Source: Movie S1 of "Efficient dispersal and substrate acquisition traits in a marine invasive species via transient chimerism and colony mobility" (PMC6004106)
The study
The authors cut small fragments ("ramets", about 1 cm²) from the edges of colonies collected in a New Zealand marina, place two side by side on glass, follow them by photography, and genotype pieces at the end with microsatellites.

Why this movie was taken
It gives finer time detail than daily stills for one pairing of ramets from two different colonies, H and I. The H label is at the upper right; the label at the upper left, rotated and cut off, is presumably I. The ramets are tied with cotton thread (the pale vertical lines) to a vertical 5.0 × 7.5 cm glass slide in flowing seawater, with natural growing edges set about 1 mm apart. The camera is outside the tank. Single view, natural colour, no stain: zooids are mustard-coloured, and tunic without zooids is translucent. The printed clock runs from 17 April 2015, 14:11 to 28 April, 10:11 (about 260 h). The caption states one image per 5 min over 12 days; this file has fewer distinct images. No scale bar.

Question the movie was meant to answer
How do two neighbouring ramets of different genotype behave over days, in their contact, shape and position on the glass?

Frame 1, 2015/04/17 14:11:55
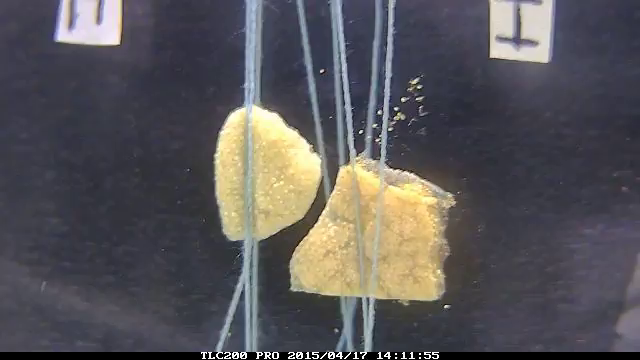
Each ramet is a piece of a colony: many tiny, clonally budded zooids embedded in a shared cellulose-rich tunic. In intact *Didemnum*, each zooid draws in seawater through its own oral siphon, filters out food and discharges into common cloacal channels that empty through shared openings. Didemnid zooids are not joined by the tunic blood vessels that botryllid ascidians use when they meet, so recognition between colonies probably depends on the tunic and its cells. The tunic also has to heal cut margins, grip the glass and carry the zooids as the colony spreads or changes shape. The experiment asks whether two genotypes fuse, reject, overgrow or move away from each other.

At the start, the ramets are separate. A narrow strip of bare glass still lies between their facing edges, so no contact response can have begun. Both are densely packed with mustard-coloured zooids. The presumed I ramet is compact and mostly smooth-edged, while H keeps the angular outline of a recent cut, with a ragged greyish fringe on its upper and outer sides that is probably damaged tunic with few zooids. The loose grains above H may be zooids or larvae released by cutting. The dark lines across H could be cloacal channels, but siphons and water flow can't be resolved. The threads are probably still holding both ramets in place.

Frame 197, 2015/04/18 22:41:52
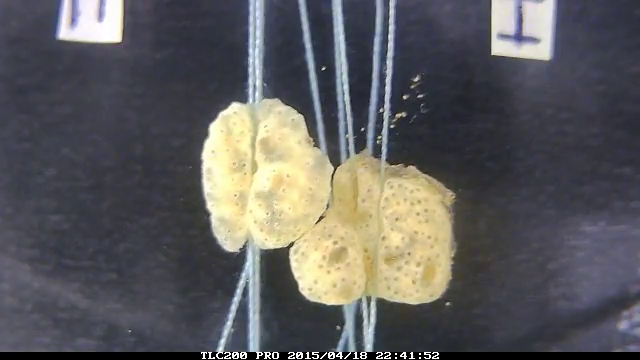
Both ramets are recovering from cutting and resuming pumping. Dark pores, about one per zooid and probably oral siphons, open first on I's outer lobe within about 4 h, then sparsely on H's lower lobe by about 6 h, and cover most of H by the next morning. On the 18th I shuts down twice, near 17:11 and again at 19:41. Its siphons vanish, first across nearly all of I and the second time mainly on its outer lobe. Its bulge pulls back from H each time and recovers within an hour or two. H's siphons stay wide open both times, so the two genotypes are not yet reacting together. This fits reversible closure with partial deflation, though its trigger is unknown.

The tunic swells into lobes around the threads, and H's cut corners round off, most quickly in the first 16 h. Renewed flow probably inflates the cloacal spaces as the tunic relaxes and heals, since budding alone seems too slow. The broader dark patches may be cloacal openings or thin tunic over these spaces.

This expansion brings the facing margins together at I's bulge and H's lower lobe. Each ramet keeps its own outline, with a dark seam between them, so there is apparent contact but no visible fusion, and no clear sign of rejection.

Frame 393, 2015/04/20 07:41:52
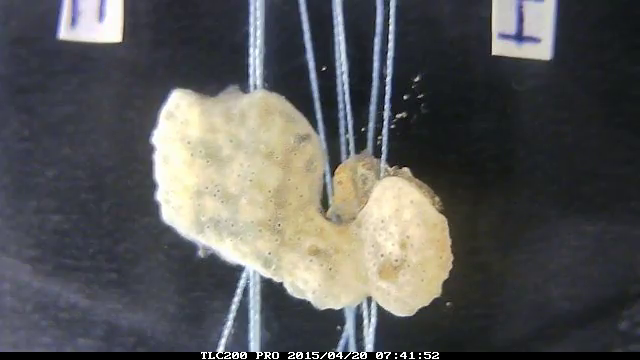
The two genotypes' tunics now appear to fuse. A seam still separates I from H's lower lobe early on the 19th, but by 15:11 they are broadly joined, and by 02:11 on the 20th only a shallow dip or none remains between them. No dead band is visible at the junction, which argues against rejection here. Meanwhile I's bulge loses its touch with H's damaged upper part, so only the lower contact matures. I's own lobes close over their thread during the same day, so the foreign junction heals much like self tissue. Fusion between genotypes is not surprising here: randomly paired New Zealand colonies fused in about 80% of cut-surface assays (PMC3269411). Probably the outer cuticles break down and the tunic matrices merge, but a smooth surface cannot prove cellular mixing.

The new whole already shuts down together, near 17:11 and 21:41 on the 19th and 04:41 on the 20th, and reopens within about two hours each time. At 16:41 I and H's adjoining lobe are losing their siphons while H's outer lobe is still open, and half an hour later it has closed too. A signal crossing the junction is possible, though a shared stimulus could do the same. The junction holds throughout.

I also spreads outward, with pale, zooid-poor patches between its zooid clusters, so flattening and tunic remodelling probably contribute more than budding. H's outer lobe rounds up behind a persistent cleft, while its upper part darkens and shrinks, probably degenerating after damage.

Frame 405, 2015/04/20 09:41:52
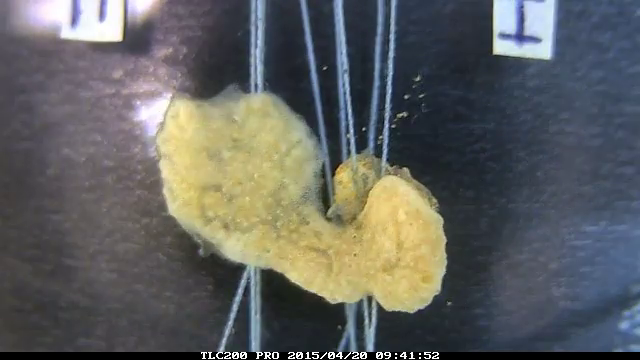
The fused pair abruptly stops feeding again, its fourth joint shutdown since the tunics met. Siphons stay open across I and H's outer lobe until 09:11. By 09:41 nearly all have vanished, the outer margins have drawn in by a few percent, and zooids show as dense mustard grains inside a clearer rim of tunic. Within 30 minutes, the zooids have probably shut their siphons and pulled back while the water-filled cloacal spaces deflated, which is far too fast for tissue loss. The lighting changes in the same frame and exaggerates the graininess, but cannot explain the inward-shifted margins.

The light may contribute, but the three earlier joint shutdowns, about 4.5 to 7 h apart, came under steady light with the slide still. An internal cycle of pumping and rest is therefore as likely as an outside trigger. In the related didemnid *Diplosoma*, contractile tunic cells conduct such responses. Here, I and H contract together, but both could simply sense the same stimulus, so this does not prove they are coupled. Their bridge holds through the contraction, which supports real tunic attachment.

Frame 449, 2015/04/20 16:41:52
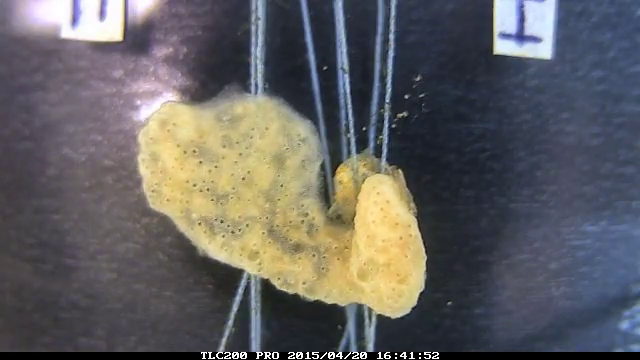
The joined colony recovers from its contraction, then goes through another full cycle, which supports reversible rest rather than injury or rejection. A few siphons reappear by 10:41, and by 12:11 they dot I, the bridge and H's outer lobe. I's outer margin also re-extends within those 2.5 h. Renewed pumping probably refills the cloacal spaces, and the pale gaps between zooid clusters become clearer as the tunic stretches. By 14:41 nearly all siphons on I and the bridge have closed again, few remain on H's lobe, and I's margin has drawn in by several percent. By 15:41 I's siphons are open once more. Neither the light nor the slide changes at that closure, and it comes 5 h after the last, so no outside trigger is needed.

Before this, H's outer lobe changes differently. Between 12:11 and 13:11 its free margin shifts sharply toward I, and the lobe narrows. Its inner edge becomes a ridge that seems to overhang the bridge. Siphons remain visible on it, so it is alive and this is not simply a whole-colony contraction. It has probably lost grip on the glass and is tilting or folding, though active tunic contraction could contribute.

The crease does not show that fusion has failed: tissue stays continuous beneath it. H's dark upper remnant shows no recovery.

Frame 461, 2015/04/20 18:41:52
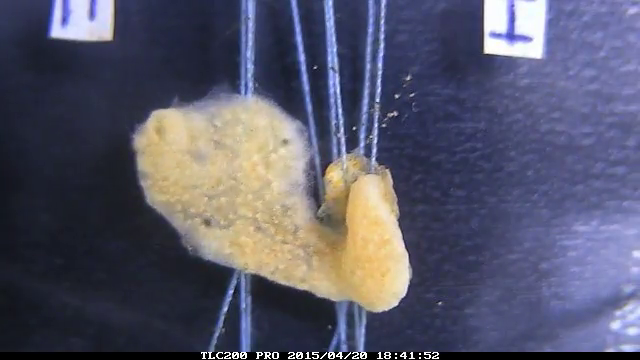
The joined colony shuts down again, 4 h after its last closure and once more within 30 minutes. Until 18:11 I keeps pumping with its siphons open. The broad round patches on I's outer lobe and at the base of H's lobe, probably cloacal spaces or openings, sharpen by 17:11. By 18:41 nearly all siphons on I, the bridge and H's lobe are gone, the round patches have shrunk or closed, and the outer margins have drawn in a few percent relative to the threads. Zooids again show as packed grains behind a clear, fuzzy tunic rim.

The trigger stays open. The light changes between 17:11 and 17:41, yet I's siphons stay open. Closure coincides with a shift of the whole slide in view, so a jolt may have set off this one. But the closure at 14:41 came with neither jolt nor light change, and the spacing is similar, so a disturbance may only advance a cycle that runs by itself.

The bridge withstands this contraction too. H's dark upper remnant shows no matching response, consistent with degenerating tissue. Shared timing still cannot prove that signals cross the fusion.

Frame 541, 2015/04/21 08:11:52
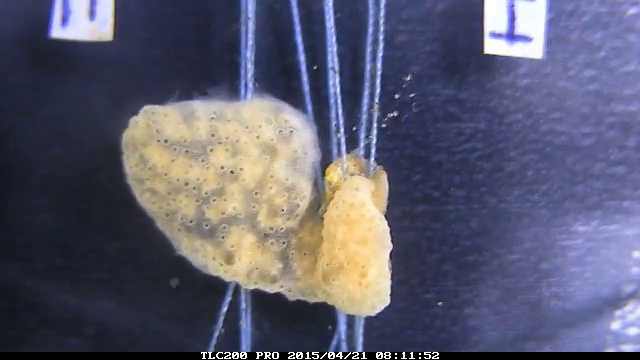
The fused colony recovers from its evening contraction and then slowly draws together. By 21:11, siphons have reopened across I, the bridge and H's lobe, and I's outer margin has re-extended. Siphons remain widely visible through the night, consistent with sustained pumping: the closures that came every 4 to 7 h over the previous day pause here.

H's lobe then creeps toward I for about nine hours, its inner ridge closing over more of the bridge. This is much slower than its earlier lurch, so gradual tunic contraction or regripping of the glass seems likelier than another sudden slip, though sagging could contribute. I's inner margin advances toward H, closing the notch between them, and from about 01:41 its outer margin eases inward, suggesting a small shift of I itself rather than spreading alone.

Beside the bridge, a zooid-poor strip sharpens by 06:11. It is probably thin tunic or a cloacal channel; siphons line it, and tissue stays continuous below, so it isn't evidence of rejection. H's upper remnant shows no open siphons.

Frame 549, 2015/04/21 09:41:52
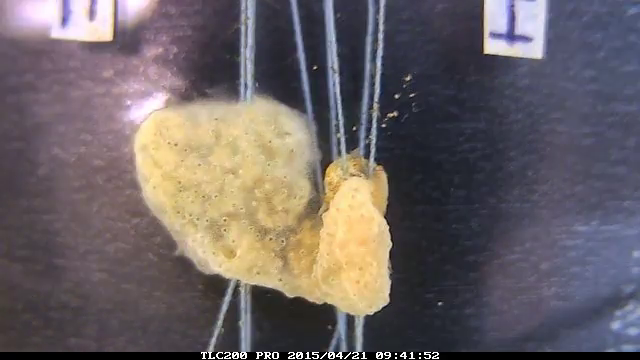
I is drawing in gradually this time, without the full shutdown of the earlier contractions. Its outer margin retreats toward the thread through all three half-hour steps, fastest at first, for a loss of roughly 6–7% of I's width. Its inner margin and H's outer edge barely move, so I is shortening from its free side rather than sliding across the glass. A small tag at its lower margin may be tunic still stuck to the glass.

Many siphons stay open but look narrower, and the zooid-poor gaps close up. Reduced pumping probably lets the cloacal spaces partly deflate as the tunic contracts, although brighter lighting also softens those gaps. H's lobe becomes knobblier and its siphons harder to see, suggesting a milder response.

The slide does not visibly shift. The light brightens as the retreat begins, so it could have prompted this partial response, but most earlier closures needed no light change, and flow or an internal rhythm remains possible. The bridge holds, and H's upper remnant does not recover.

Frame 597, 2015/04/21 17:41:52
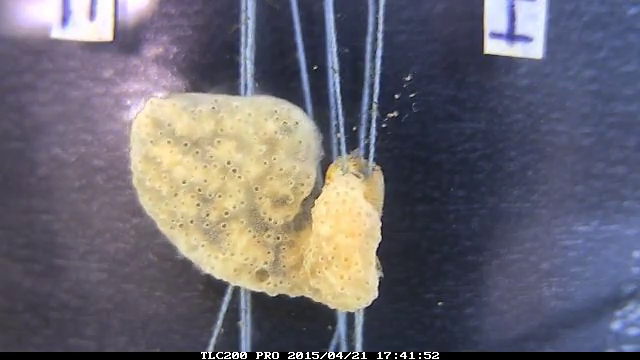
I recovers from its gradual contraction within about an hour. By 10:41 its siphons gape again, zooid-poor gaps reappear, and its outer margin has regained roughly the width it lost. That speed fits cloacal spaces refilling as pumping resumes, not new growth. The margin then eases in slightly and largely holds, with siphons open throughout, so this looks like sustained feeding. A dark round opening near the bridge at 17:41, probably cloacal, was not evident there earlier, hinting that outflow sites change.

H's lobe recovers too: from 12:11 its siphons become clearer, but it resumes creeping toward I. Both its inner and outer edges shift the same way, covering more of the bridge, so it is moving or tilting, not simply deflating. A small tag now trails from its outer margin, perhaps tunic peeling off the glass. Active pull and loss of grip both remain possible. H's upper remnant is left more exposed, still without visible siphons, while the bridge stays continuous.

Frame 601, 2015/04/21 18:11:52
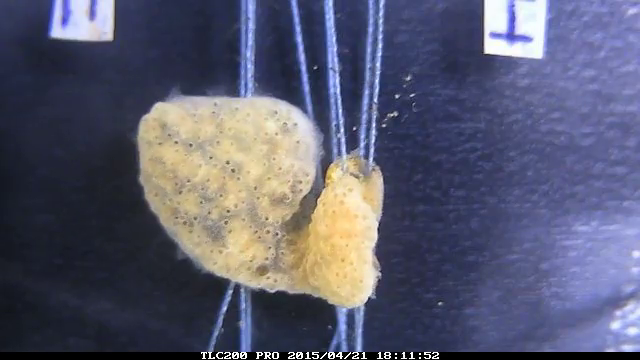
I is drawing in again, but so far only as a partial contraction. Its free outer margin retreats by about 4% of I's width within 30 minutes while its inner margin hardly moves, and the upper edge settles slightly. Many siphons stay open and the dark, probably cloacal, opening near the bridge persists, so pumping has probably fallen rather than stopped. Wisps outside the retreating margin may be thin tunic still stuck to the glass, though the earlier glare could have hidden them. H's lobe also pulls up at its lower tip and becomes knobblier, with fainter siphons.

The lighting switches in this interval while the threads stay put, so slide movement is not needed here. The light may have prompted this contraction, but a simple daily cue cannot account for the series: closures have come near 17:00 and 20:00 on the 18th, 17:00 and 22:00 on the 19th, and at 04:41, 09:41, 14:41 and 18:41 on the 20th, mostly in steady light. An internal cycle that outside changes can disturb fits better. The bridge stays continuous.

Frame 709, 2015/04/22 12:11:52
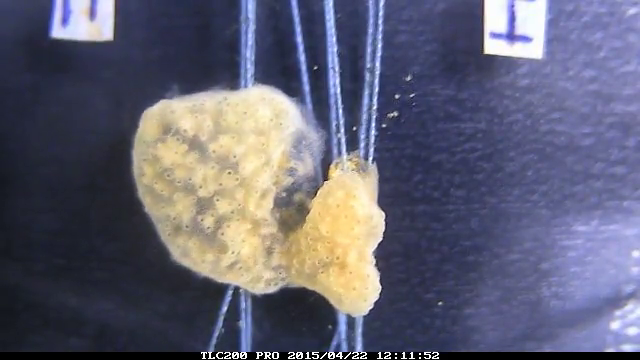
The fused colony keeps cycling between feeding and shutdown, but I's side facing H no longer recovers fully. I's evening contraction first runs to completion: by 19:11 its siphons have closed and its outer margin has drawn in by more than 10% of its width. It reopens by 20:41 and has re-extended by 22:11. I closes again at 02:41–03:11 and at 09:11, reopening within one to two hours each time, and is open at 12:11. These closures, 6.5 to 7.5 h apart, run through night and morning with no light change or slide movement after the first began, which favours an internal cycle. H's lobe also smooths and loses visible siphons at 19:11 and 03:11, but keeps some at 09:11.

The notch beside H opens during the evening contraction, closes by 22:11, and is reopening by 00:41, before the next shutdown. From then on I's inner margin stays withdrawn after siphons reopen, so deflation alone is not enough. By 12:11, translucent, zooid-poor tunic lies outside a pale ridge, while I's outer margin has re-extended. Zooids have probably been drawn away as the tunic contracted, though local regression is possible.

H's lobe becomes knobbly again and extends at its lower tip. The bridge remains continuous, but a dip now marks its lower edge and it looks narrower. This could be early separation or just reshaping; no dead band indicates rejection.

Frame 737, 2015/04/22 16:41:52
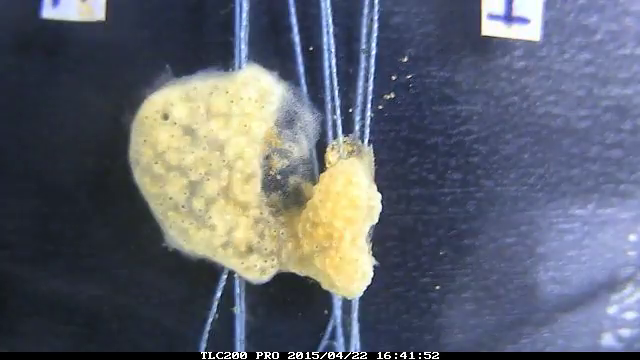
I is vacating its side facing H, while its main body completes another feeding–shutdown cycle. Siphons stay open to 14:11, nearly all close by 14:41–15:11, then reopen by 16:11 under similar lighting, so the closure is real. It comes 6 h after the last one. I's outer margin recovers almost fully, but the zooid-rich ridge beside H stays further back. The thin tunic beyond it keeps its outer limit on the glass, which fits contraction drawing zooids away from anchored tunic. A few deeper-orange clumps remain stranded there, probably regressing zooids, so both retraction and local regression may contribute.

A large round opening, probably cloacal, is evident near the bridge at 13:41 and on I's outer shoulder at 16:41, suggesting that outflow sites can change within hours.

H's lobe keeps its own time. At 15:11–15:41 siphons are visible on it while most of I's are shut, and by 16:41, as the slide and light change, it turns knobbly and its siphons are harder to see while many of I's are open. This argues against tight coordination despite attachment. The bridge holds; its lower dip persists without a dead band.

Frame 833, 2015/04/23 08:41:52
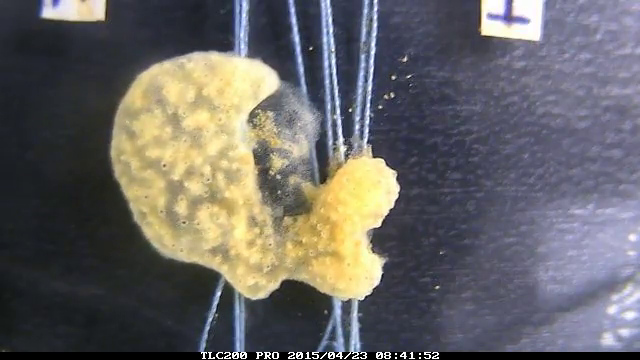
The joined colony is pulling apart along its upper half while staying attached below. I's outer margin regains its recent losses by 19:41. It then shuts down fully at 21:11, again about 6 h after the last closure, and reopens within an hour. Siphons are open for most of the night, apart from a weaker partial contraction near 04:41. I's upper and lower ends keep extending slowly, so this is steady spreading on top of pumping cycles. I's inner margin sinks back into a sharp concave edge, and its upper corner curls over the vacated tunic. That tunic keeps its outer limit on the glass, while the stranded clumps break into fine grains, which favours regression there alongside zooid withdrawal.

H's lobe reverses its creep toward I. Its upper part bulges steadily outward, a cleft deepens below it, siphons become visible again, and the dark remnant almost disappears, probably overgrown or lost. The pace suggests active tunic remodelling, perhaps with regripping, rather than slipping.

Between them, the bridge spreads out, with looser zooids and a deeper lower dip, probably stretched. Separation looks more plausible than before, but no dead band indicates rejection.

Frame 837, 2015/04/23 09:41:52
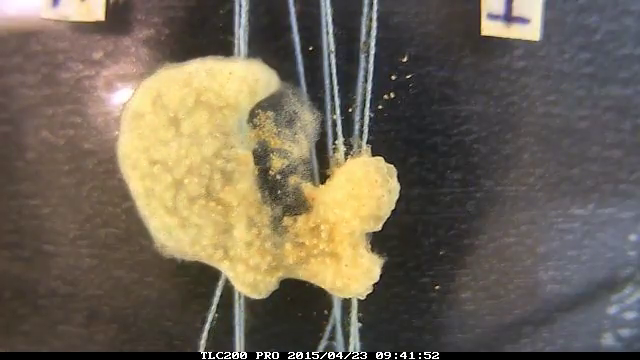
The joined colony is shutting down again, and this time I starts deflating before its siphons close. By 09:11 I's free outer margin and upper edge have already drawn in slightly, and the zooid-poor gaps have softened, yet many siphons still gape. By 09:41 nearly all have closed, and the outer margin has retreated by about 4% of I's width in total. Pumping probably falls first, letting the cloacal spaces partly empty, before the zooids close fully. Brighter light flattens the contrast but cannot move the margin.

Illumination changes before the siphons close, while the threads stay put, so a delayed light response is possible here and a jolt is not needed. But yesterday's shutdown near this hour came in steady light, and others have fallen at night and in the afternoon, so the light may coincide with or advance a cycle rather than drive it. H's siphons fade over the same half hour, which a shared cue could explain without coupling.

I's inner concave edge, the vacated tunic and the bridge barely change, so this brief deflation adds little to the slow separation.

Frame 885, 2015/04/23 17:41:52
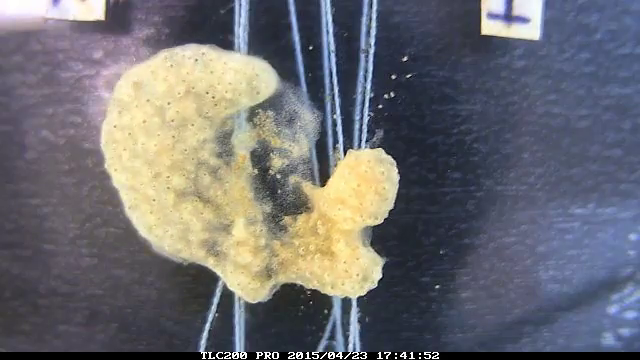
I resumes feeding, then starts a second withdrawal from its side facing H. Its siphons are still shut at 10:41 but open by 12:11, and by 13:41 its outer margin has re-extended, consistent with cloacal spaces refilling. From 14:41, a translucent, zooid-poor gap opens inside I's concave edge beside the thread, widening through 17:41 while siphons stay open and the outer margin largely holds. Smaller gaps spread toward the bridge.

The zooid-rich body has probably contracted away from tunic anchored at the thread, leaving a strip of deeper-orange zooids there, much like the clumps stranded earlier. An enlarged cloacal space or local regression could contribute, but the gap grows without matching outward expansion.

H's lobe regains siphons and rises slightly into a rounder knob on a clearer neck. The bridge remains continuous, though zooids thin on I's side of it. The retreat is cutting through I's own tissue, which fits remodelling or active separation better than a sharp rejection boundary.

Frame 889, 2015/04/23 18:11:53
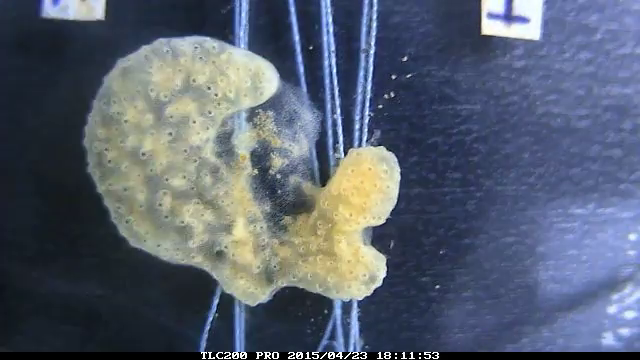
I inflates strongly within 30 minutes, probably because its zooids pump harder and refill the cloacal spaces. Its siphons gape wider, its zooids separate into distinct clusters across clearer tunic, and its free outer margin and upper edge push outward, adding roughly 10% to I's width. That is far too fast for budding. The lost glare sharpens the contrast, but the margin also advances along the lower outer side, where there was little glare, and the threads stay put.

The tunic anchored at the thread, the vacated area and the bridge hardly move, so I is stretching toward its free side rather than sliding away from H. H's lobe and lower tip swell only slightly, so the response is stronger in I.

The lighting switches much as it did on the evening of the 21st, when I contracted. The same change has now been followed by contraction once and inflation once, so it does not reliably trigger closure. The swelling may add tension across I's thinning inner side, but no new break appears.

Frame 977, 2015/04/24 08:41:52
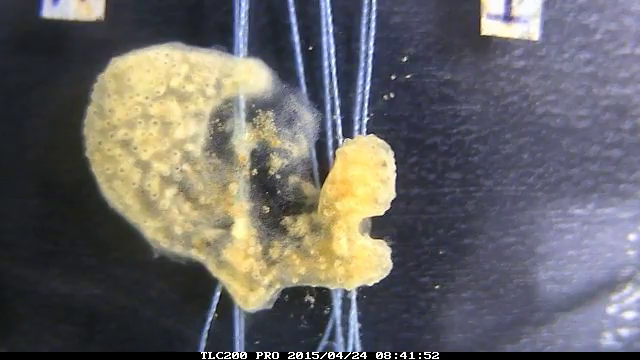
I's feeding tissue is retreating from the junction. The evening inflation was brief: by 20:41 the upper edge and lower outer margin have drawn in, though siphons still gape until 23:11. I then contracts, with most siphons closed at 01:41, and re-expands by 04:11, with reopened siphons smaller than before. The lower outer edge does not regain its bulge and leaves wisps, probably tunic still stuck to the glass.

On the inner side, the clear gap by the thread deepens, and a greyish, grainy zone spreads from it toward the bridge. Zooids there become loose, pale or deeper-orange beads without visible siphons, and stay that way after I's outer siphons reopen. Local regression therefore looks likelier than temporary closure, alongside withdrawal of healthy zooids.

H's lobe turns knobbly and its siphons fade by 23:11, while I's are still open, again arguing against tight coordination. H's lobe also extends upward. The bridge remains continuous, but its scattered zooids suggest weakening without a discrete rejection band.

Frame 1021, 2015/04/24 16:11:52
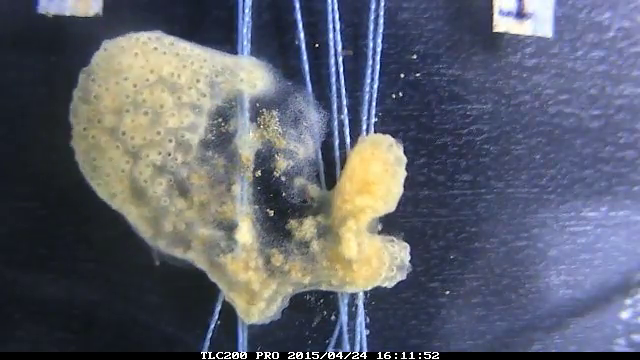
I goes through two shutdowns and recoveries, ending with its outer side more expanded than before, while its tissue facing H keeps failing to recover. The first is complete by 09:11: within half an hour nearly all siphons vanish and the outer margin draws in by several percent. The light changes only afterwards, by 09:41, so it cannot have started this closure. By 10:11 the margin has re-extended although siphons still look narrow or shut, and by 10:41 many are open. The slide then shifts, and by 11:11 the siphons have closed again with a smaller loss of width, so a jolt may have set off this second closure. By 12:41 siphons gape once more, and the outer and upper edges keep extending until about 15:41, probably through cloacal refilling plus some spreading; the slightly larger view exaggerates the gain.

I's upper inner corner turns pale and fuzzy, and the abandoned tunic beyond it looks frayed, with scattered grains. This supports continuing local regression and tunic breakdown.

H's lobe becomes a smoother finger, while its lower tip swells outward with clearer tunic between zooids. The low bridge remains continuous, but its zooids are sparse.

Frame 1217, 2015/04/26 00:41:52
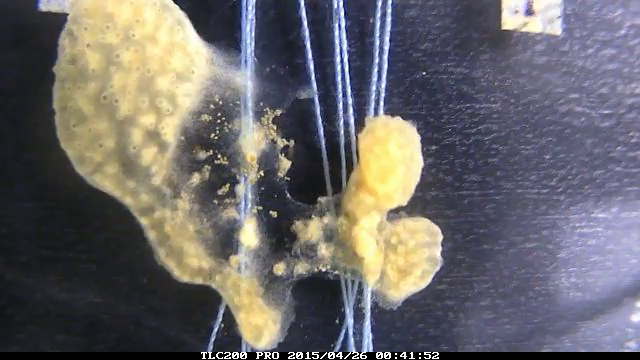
The fused colony is splitting, as I's feeding body migrates away from H and the tunic it left behind disintegrates. I's upper end keeps advancing while its lower outer margin and its inner edge draw in, so the body narrows and travels rather than simply inflating. Siphons are open through most of the interval, but I closes completely at about 22:11–23:11 on the 25th, its margin drawing in, and reopens by 00:11. Its feeding cycle therefore survives the move. Local tunic contraction and regripping at the leading side probably drive the travel.

The vacated tunic beside H's lobe begins to tear by about 22:41 on the 24th, and the hole is clearly open by 01:41. It widens by 03:41, the rest is rags by 14:11, and most has gone by 19:11. Breakdown of tunic without living zooids, plus pull from I, could both contribute.

The bridge thins to translucent tunic holding a few zooid clumps. Its deepening concave edges suggest tension, yet it is still continuous. H's lower tip swells outward, then folds down beside its stalk, so both partners are moving their zooids away from the junction. The tear lies mainly in abandoned tissue, favouring active separation over a sharp rejection line.

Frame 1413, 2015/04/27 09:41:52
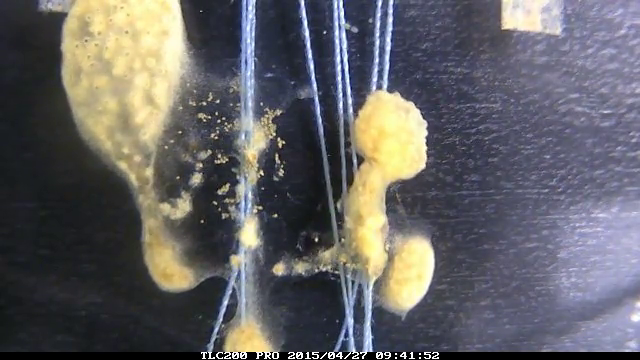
The fused colony's zooid-bearing bridge has now parted, and each partner is also breaking up within its own tissue. The bridge's translucent middle clears from about 11:41 on the 26th, leaving dark glass toward I and a shrinking string of clumps on H's stalk. One of these clumps turns grainy and deeper orange by 10:41 and then dwindles, so its zooids are probably regressing. A film of tunic too thin to see could remain.

I's feeding body keeps moving up and away. It still cycles, with siphons shut briefly near 09:11 and 14:11 on the 26th and visible again afterwards. Its tail is drawn into a narrow neck. I's lowest lobe pinches off around 17:11 and travels down the thread, until only a clear strand reaches back. Opposing pulls from contracting tunic, with regripping at each end, could produce this. Stranded grains stay put, so zooid-bearing pieces are moving off a fixed remnant.

H's knob climbs as its stalk thins. Its lower lobe compacts and nearly or fully separates by 04:11.

Because the splits also run through each partner's own territory, this looks like general colony fission, weakening any explanation based solely on rejection. Genotype mixing remains unseen.

